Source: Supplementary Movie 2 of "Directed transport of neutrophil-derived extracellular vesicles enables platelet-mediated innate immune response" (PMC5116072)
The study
The authors study how neutrophils and platelets interact during bacterial pneumonia in mice, and test the part played by cyclooxygenase-1 (Cox1), an enzyme that makes prostaglandins and thromboxane from arachidonic acid.

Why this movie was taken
It is one of two movies of neutrophils in lung tissue ex vivo; this one is from a Cox1-/- mouse, the other from a wild-type mouse. E. coli was instilled into the trachea; 4 h later antibodies were injected to label neutrophils (anti-Gr1-Alexa488, green) and PECAM-1 on endothelial cells, which marks blood vessels (Alexa568, red). The lung was then removed, filled with agarose, sliced with a vibratome and filmed as time-lapse z-stacks on a spinning disc confocal microscope (20x objective). Single panel: a 3D rendering inside a white wire-frame box. The printed clock runs from 0 to about 59 min; the colour bar beside it is labelled Time. Scale bar 20 µm.

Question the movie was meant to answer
Do neutrophils move within infected lung tissue lacking Cox1, and if so how fast and how far?

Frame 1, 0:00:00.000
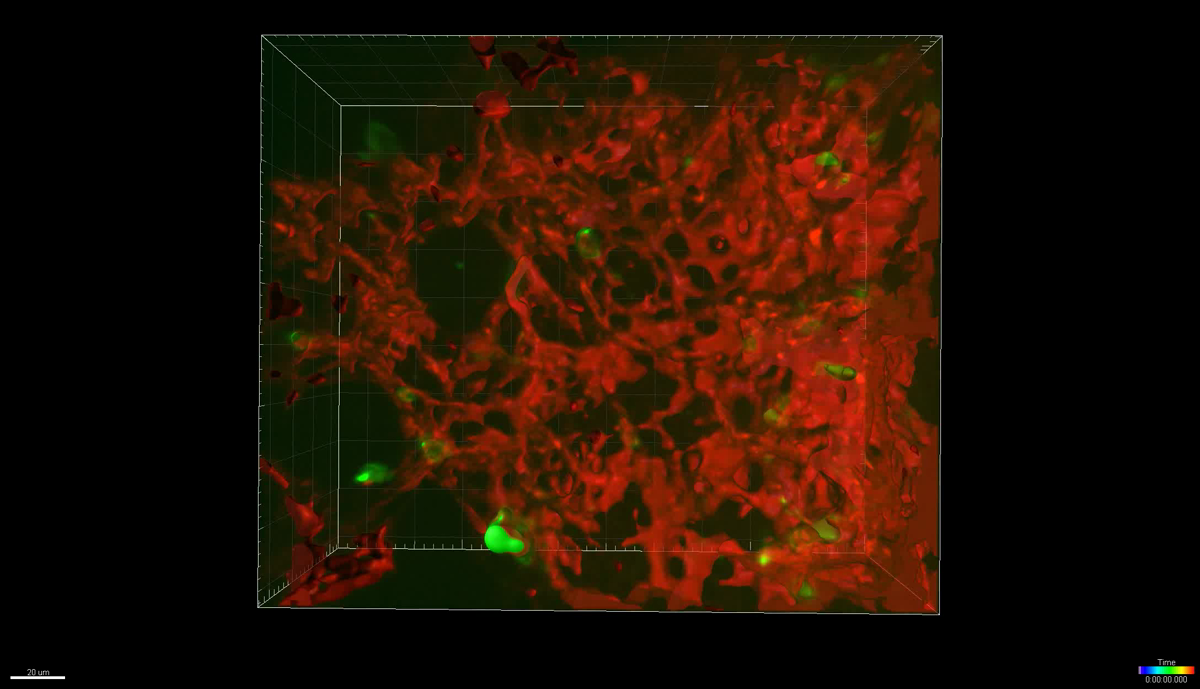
This is the alveolar wall of an infected mouse lung, where a dense capillary mesh wraps the airspaces and neutrophils pass from blood toward bacteria. PECAM-1 outlines the endothelium as a branching net with small gaps. The larger unlabelled spaces are probably alveolar lumens, now filled with agarose, and the broad continuous sheet along one side may be a larger vessel or capillary bed seen face-on.

Lung capillaries are often narrower than a neutrophil, so these cells normally deform and linger there. During infection, chemokines and adhesion molecules hold them and guide them into the airspace. Platelets can assist, and Cox1 supplies their thromboxane; this mouse lacks Cox1. Because the slice has no blood flow, sustained displacement of a cell relative to the vessels would mean active crawling.

Four hours after E. coli, a modest number of Gr1-labelled cells, presumably mostly neutrophils, lie scattered through the tissue. Most overlap or border the capillary net, while a few, including the brightest, sit beside open spaces. Some are rounded and others elongated, which could reflect either crawling or squeezing into a narrow capillary. Injected antibody favours cells reachable from blood, so neutrophils already in the airspaces may be undercounted. One frame cannot yet show motility.

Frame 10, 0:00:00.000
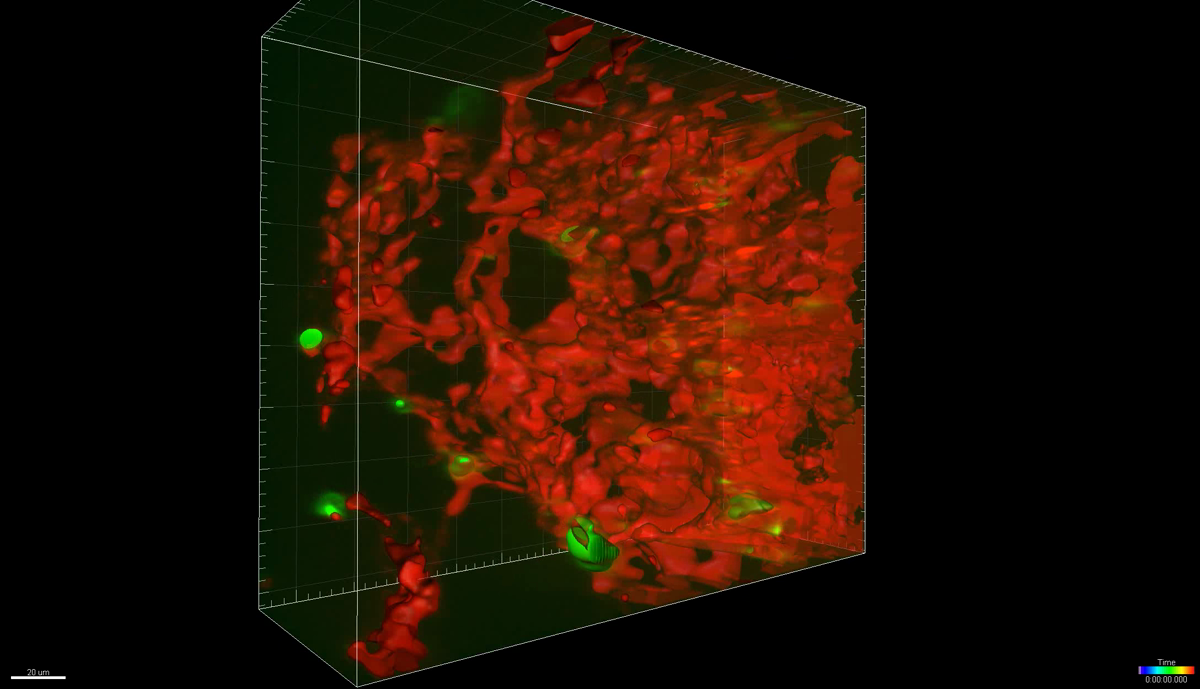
No biological time has passed: the clock still reads zero and the tissue and neutrophils turn together as the view rotates, so none of these shifts is crawling. The oblique view shows that the PECAM-1-positive capillaries form a folded, three-dimensional mesh around the open spaces, fitting alveolar walls around lumens. Neutrophils sit at different depths in it. Several remain against or within the endothelial network, while a rounded one at its margin and another near an isolated vessel strand border open space. These could be cells that have left the blood or cells in vessels cut or poorly labelled at the slice edge; overlap alone cannot say which.

The apparent brightness and shape of cells change with viewing angle, so they are weak guides to activation or polarity. The earlier suggestion of a larger vessel also weakens, since that sheet is probably partly overlapping capillary walls and the cut face of the imaged volume.

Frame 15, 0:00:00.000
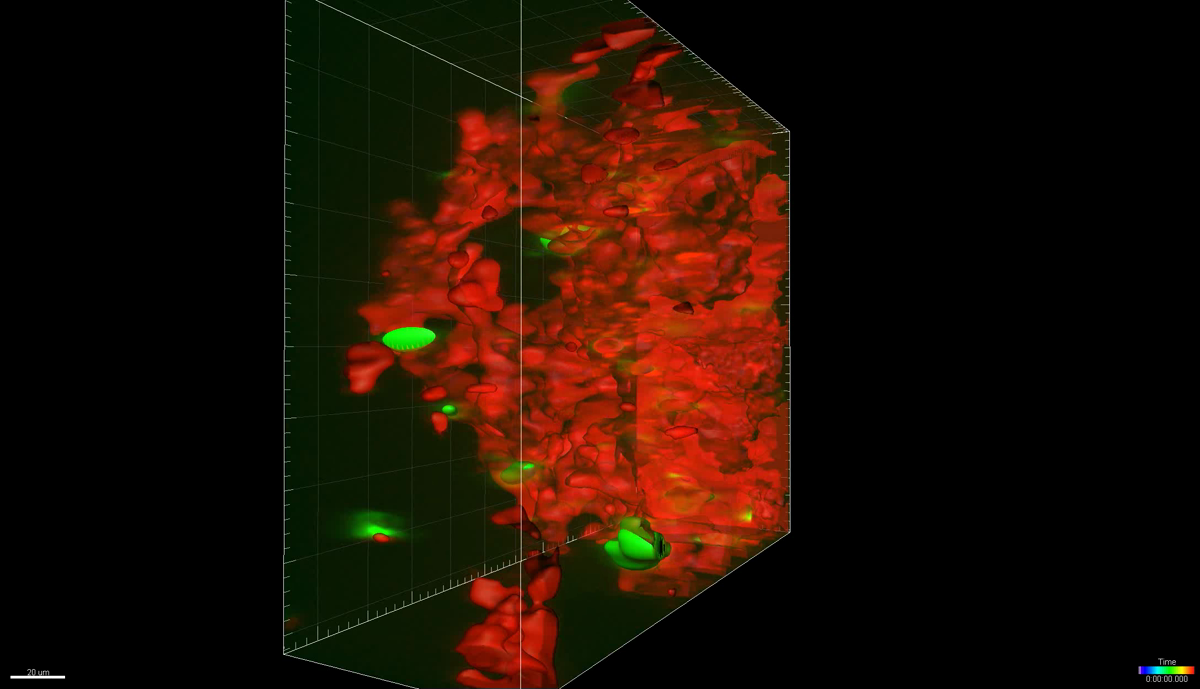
No biological time has passed here either: the clock is still at zero and the neutrophils keep their places as the whole tissue turns, so this view informs position, not motility.

Seen more from the side, the neutrophil lying below the main capillary bed and away from it separates from the isolated vessel strand that had seemed to reach it. I would therefore correct the earlier reading that it sits near that strand: they lie at different depths, and only a small PECAM-1-positive fragment stays beside the cell. It may be in an airspace, or in a capillary largely missing from the labelled volume.

The rounded neutrophil at the network's margin stays close to a vessel fragment, consistent with a place on or in an alveolar wall. It now looks elongated, probably because optical resolution is poorer in depth, so that shape is not evidence of crawling or squeezing.

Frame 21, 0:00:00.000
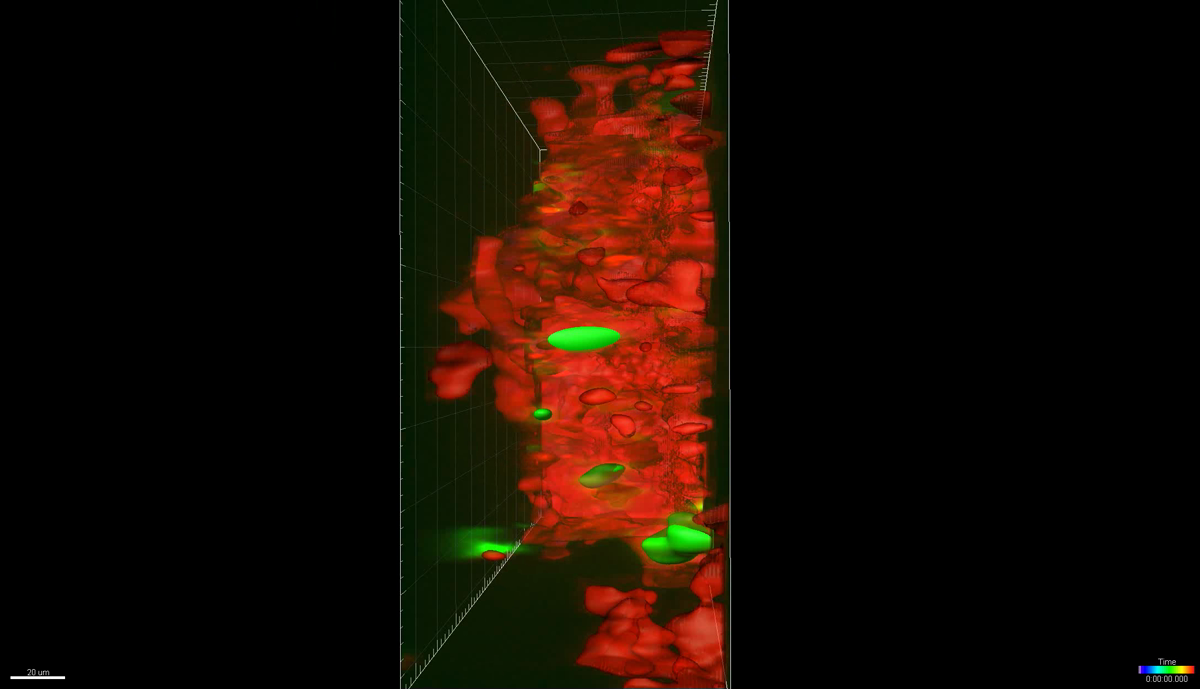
No biological time has passed, with the clock still at zero, so the neutrophils have not crawled; this nearly edge-on view only refines where they sit. The rounded neutrophil at the network's margin separates from the PECAM-1-positive fragment that had seemed to touch it, so I would withdraw that fragment as evidence that the cell lies on an alveolar wall. It now overlaps the capillary bed, but only in projection, so it could be in an airspace or in a poorly labelled capillary. By contrast, the neutrophil away from the main bed keeps its small endothelial fragment beside it, making real proximity more likely there.

The bright Gr1-positive body at the lower edge of the bed shows distinct lobes, which could be two or more touching neutrophils or one irregular cell. Neighbouring cells and vessel pieces also look stretched along the depth axis, supporting optical blur over polarization.

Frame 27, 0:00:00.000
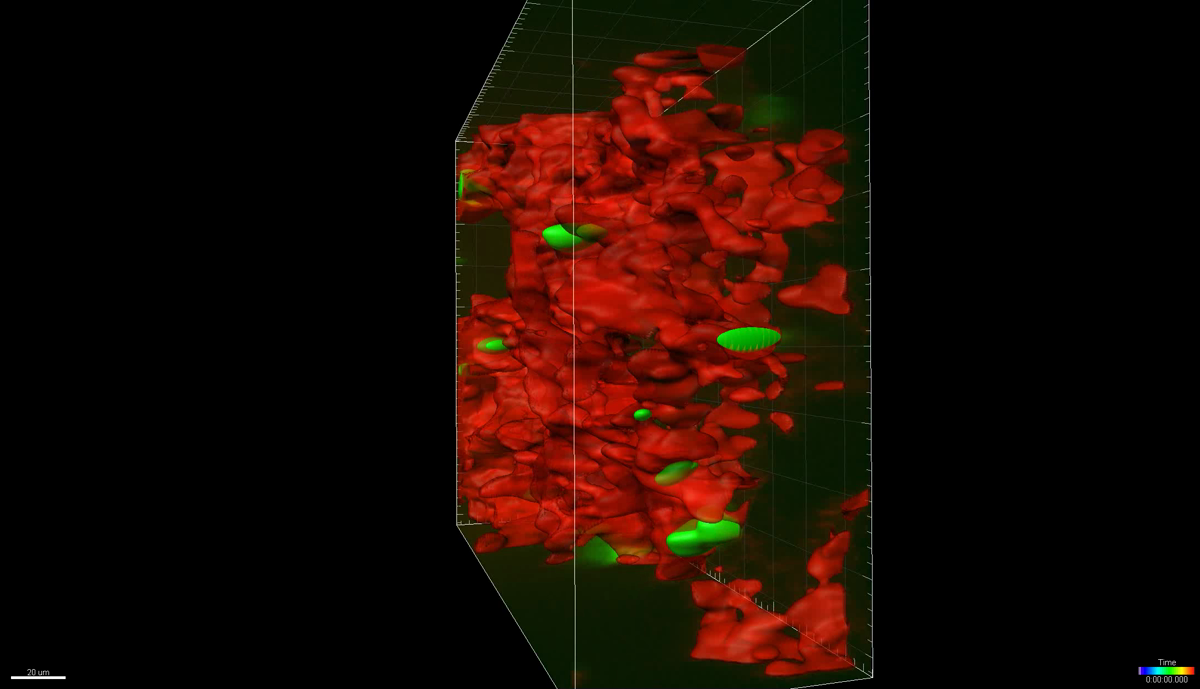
The neutrophils and capillaries still share one instant, with the clock at zero, so the apparent sliding of cells across the mesh is rotation, not crawling. The opposite side of the tissue brings other Gr1-positive cells into view. One in the upper capillary bed is partly covered by PECAM-1-positive endothelium, which fits a neutrophil lodged in a capillary or tucked into the alveolar wall, though a vessel lying in front could hide it equally well.

The large rounded neutrophil at the margin stays unobscured as the view turns, so it probably sits on the exposed side of the bed, facing an airspace or the cut edge, rather than deep within the mesh. The cell away from the main bed now overlaps its lower edge only in projection. The brightest body keeps two lobes, favouring touching neutrophils slightly, but one irregular cell remains possible. None of this yet tests motility without Cox1.

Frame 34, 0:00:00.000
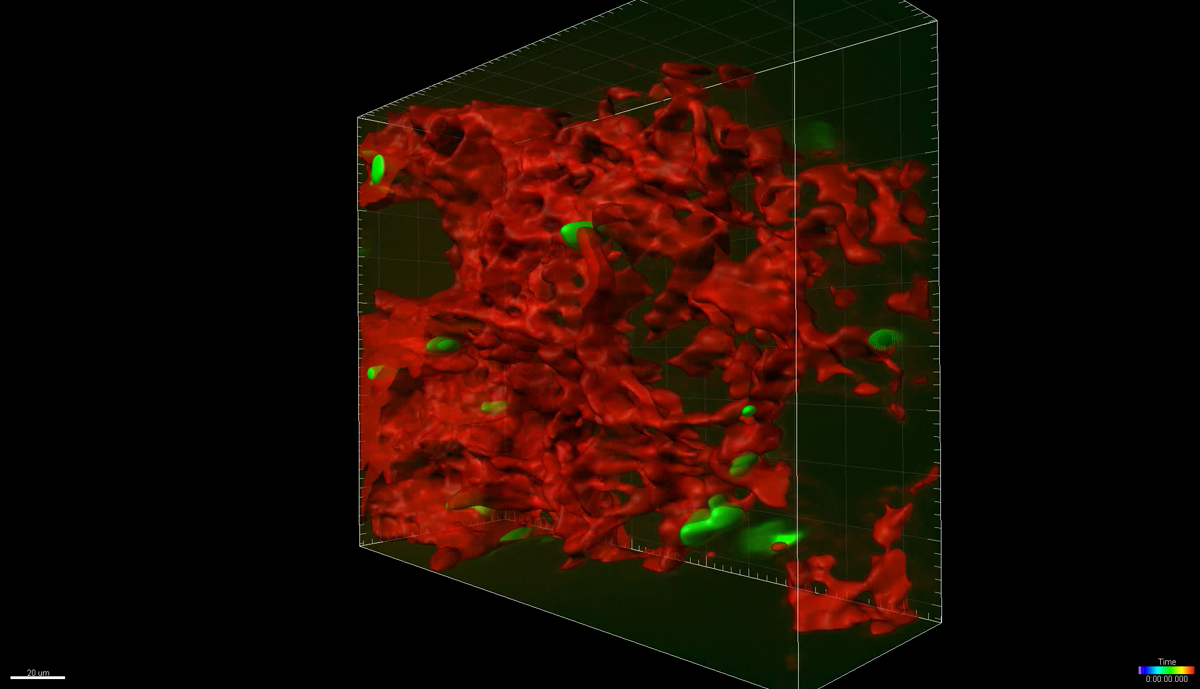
The clock still reads zero, so neither the neutrophils nor the capillaries have moved, and this turn only refines where the cells sit in the alveolar wall. The neutrophil in the upper bed now lies against the end of a tubular PECAM-1-positive segment that crosses part of it. It stays partly covered over a range of angles, which strengthens a position close to or within the capillary mesh, though it cannot separate a cell inside the vessel from one pressed against its outer wall. Other Gr1-positive cells appear dimly through the lower bed, so endothelium hid some of them earlier and a single view undercounts them.

The large marginal neutrophil swings clear of the main bed, confirming that their overlap was projection; it looks rounder among sparse vessel fragments. The isolated cell, recognisable by its small endothelial fragment, passes behind the brightest body and comes out on its other side, so the dimmer neighbour now seen there is a separate cell at another depth. It says nothing about clustering, and the bright body's own lobes could still be one irregular neutrophil or two touching ones.

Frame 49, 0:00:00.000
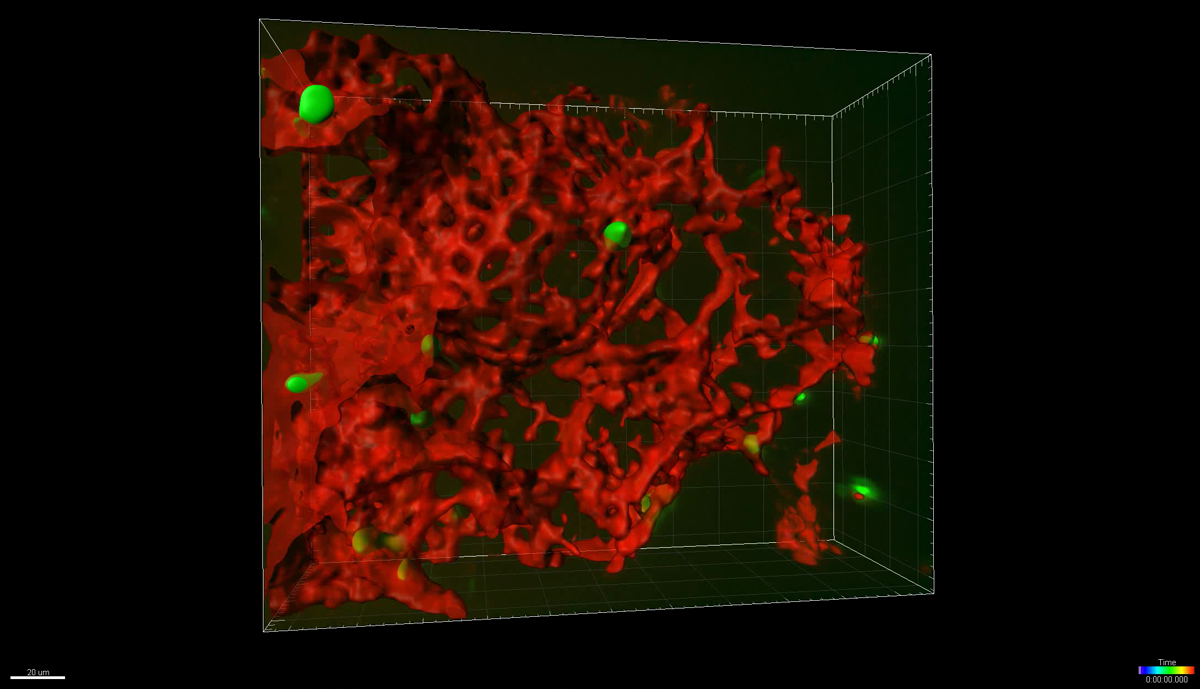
No biological time has passed, with the clock still at zero, so neutrophil movement without Cox1 remains untested; this nearly face-on view from behind changes only where the cells appear to sit. The capillaries now resolve into a honeycomb of short linked segments around small gaps, the usual form of an alveolar wall's capillary sheet, beside larger openings that are probably airspaces.

The upper-bed neutrophil separates completely from the tubular vessel segment, which was merely passing in front of it, so I would withdraw that contact as evidence of lodging. The cell now looks round and exposed beside a mesh opening, compatible with a place in or on the alveolar wall.

The lobed Gr1-positive body and the isolated cell that had passed behind it end up tens of micrometres apart, confirming that they are unrelated neighbours. The isolated cell keeps its small PECAM-1-positive fragment, while the lobed body is now partly veiled by endothelium at the lower edge of the bed.

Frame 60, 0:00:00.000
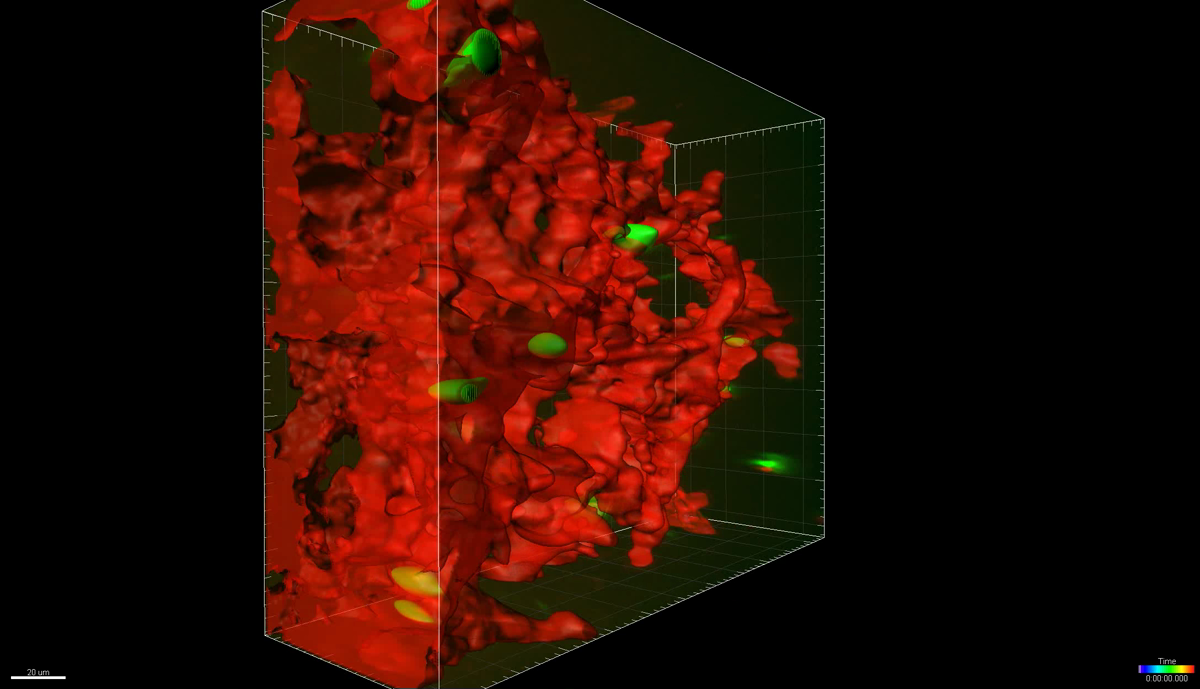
No biological time has passed, with the clock still at zero, so none of the neutrophils has crawled; this steep turn only tests which cells really lie close to capillaries. The upper-bed neutrophil stays beside endothelium bordering a large opening and is now partly covered by it. This supports a place at the alveolar wall, but not whether the cell is inside or outside the vessel.

A second neutrophil, deeper in the bed, remains veiled by PECAM-1-positive endothelium from view to view, so it is probably in or behind the capillary sheet. Two veiled Gr1-positive bodies near the lower edge also stay close together as the angle changes, making them better candidates for true neighbours than the earlier pair. The isolated cell keeps its small endothelial fragment.

The honeycomb gaps close up obliquely, as expected for a folded capillary sheet, although depth blur also thickens the vessels and elongates the cells.

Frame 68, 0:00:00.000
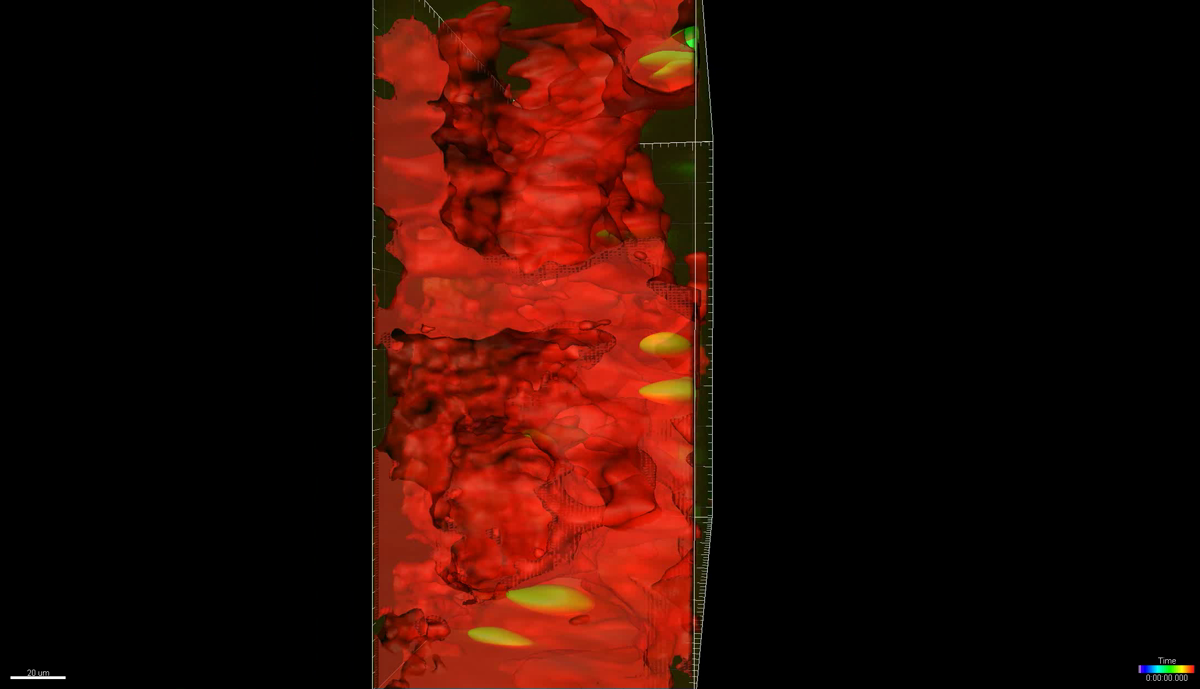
The neutrophils have still not moved, because the clock remains at zero and the whole tissue turns together until it is seen almost edge-on. From this side, the PECAM-1-positive capillary bed curves around deep recesses, as expected if folded alveolar walls enclose airspaces.

The two lower Gr1-positive bodies separate to roughly 20 µm centre to centre, so I would soften the earlier reading of true neighbours: they are near each other but not touching. Two neutrophils in the middle of the bed close up only because they now line up in this view.

Those two middle cells turn from clear to veiled just as they pass behind the rendered face closing the imaged volume. Veiling is therefore weaker evidence than I claimed that endothelium covers a cell or that it sits within a capillary. Nearly all the cells are drawn out along the depth axis, which supports blur rather than polarity.

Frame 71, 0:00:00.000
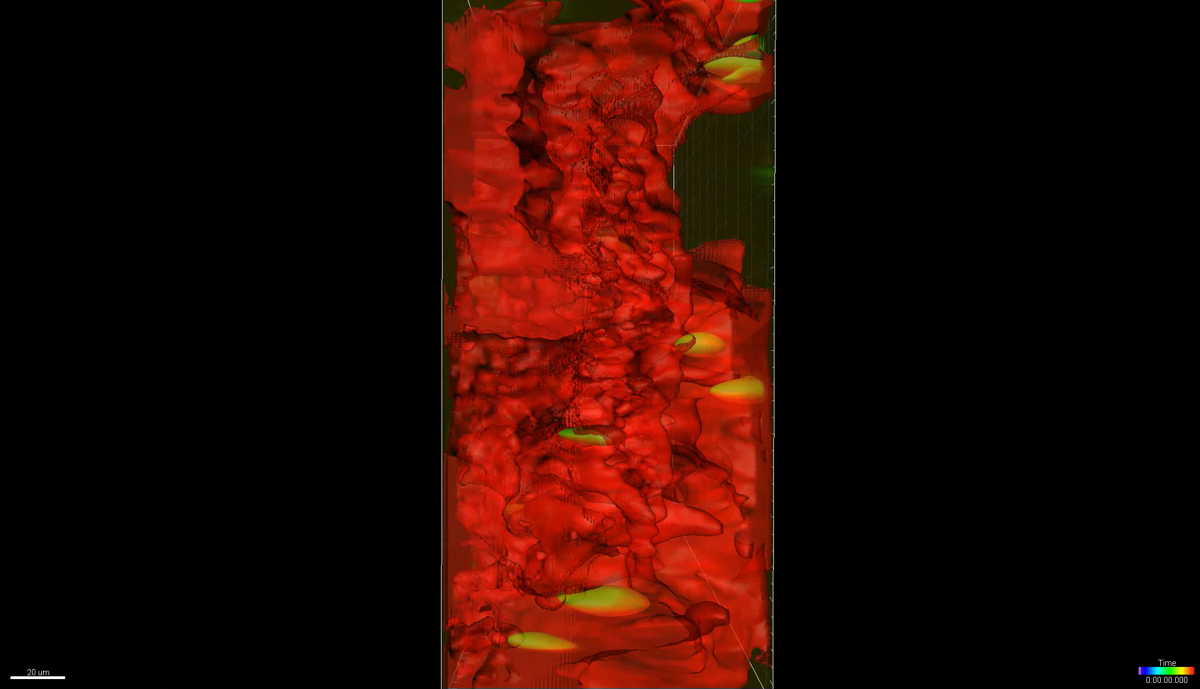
No biological time has passed, with the clock still at zero, so Cox1-deficient neutrophil motility remains untested; the tissue simply turns through edge-on and begins to show the other flank of the capillary bed.

That turn uncovers a neutrophil in the middle of the bed, first a sliver and then most of a cell, lying in a cleft between PECAM-1-positive folds with an endothelial ledge still over part of it. Unlike the cells veiled by the closing face of the volume, this one is hidden by sculpted endothelium, so it is a better candidate for a neutrophil nestled in the alveolar wall. Whether it is inside a capillary or against its outer surface remains open.

The two middle neutrophils no longer line up and sit at least about 20 µm apart, confirming that they are separate cells. One end of the upper cell has lost its veil while the rest stays covered, again showing that veiling depends on viewing angle.

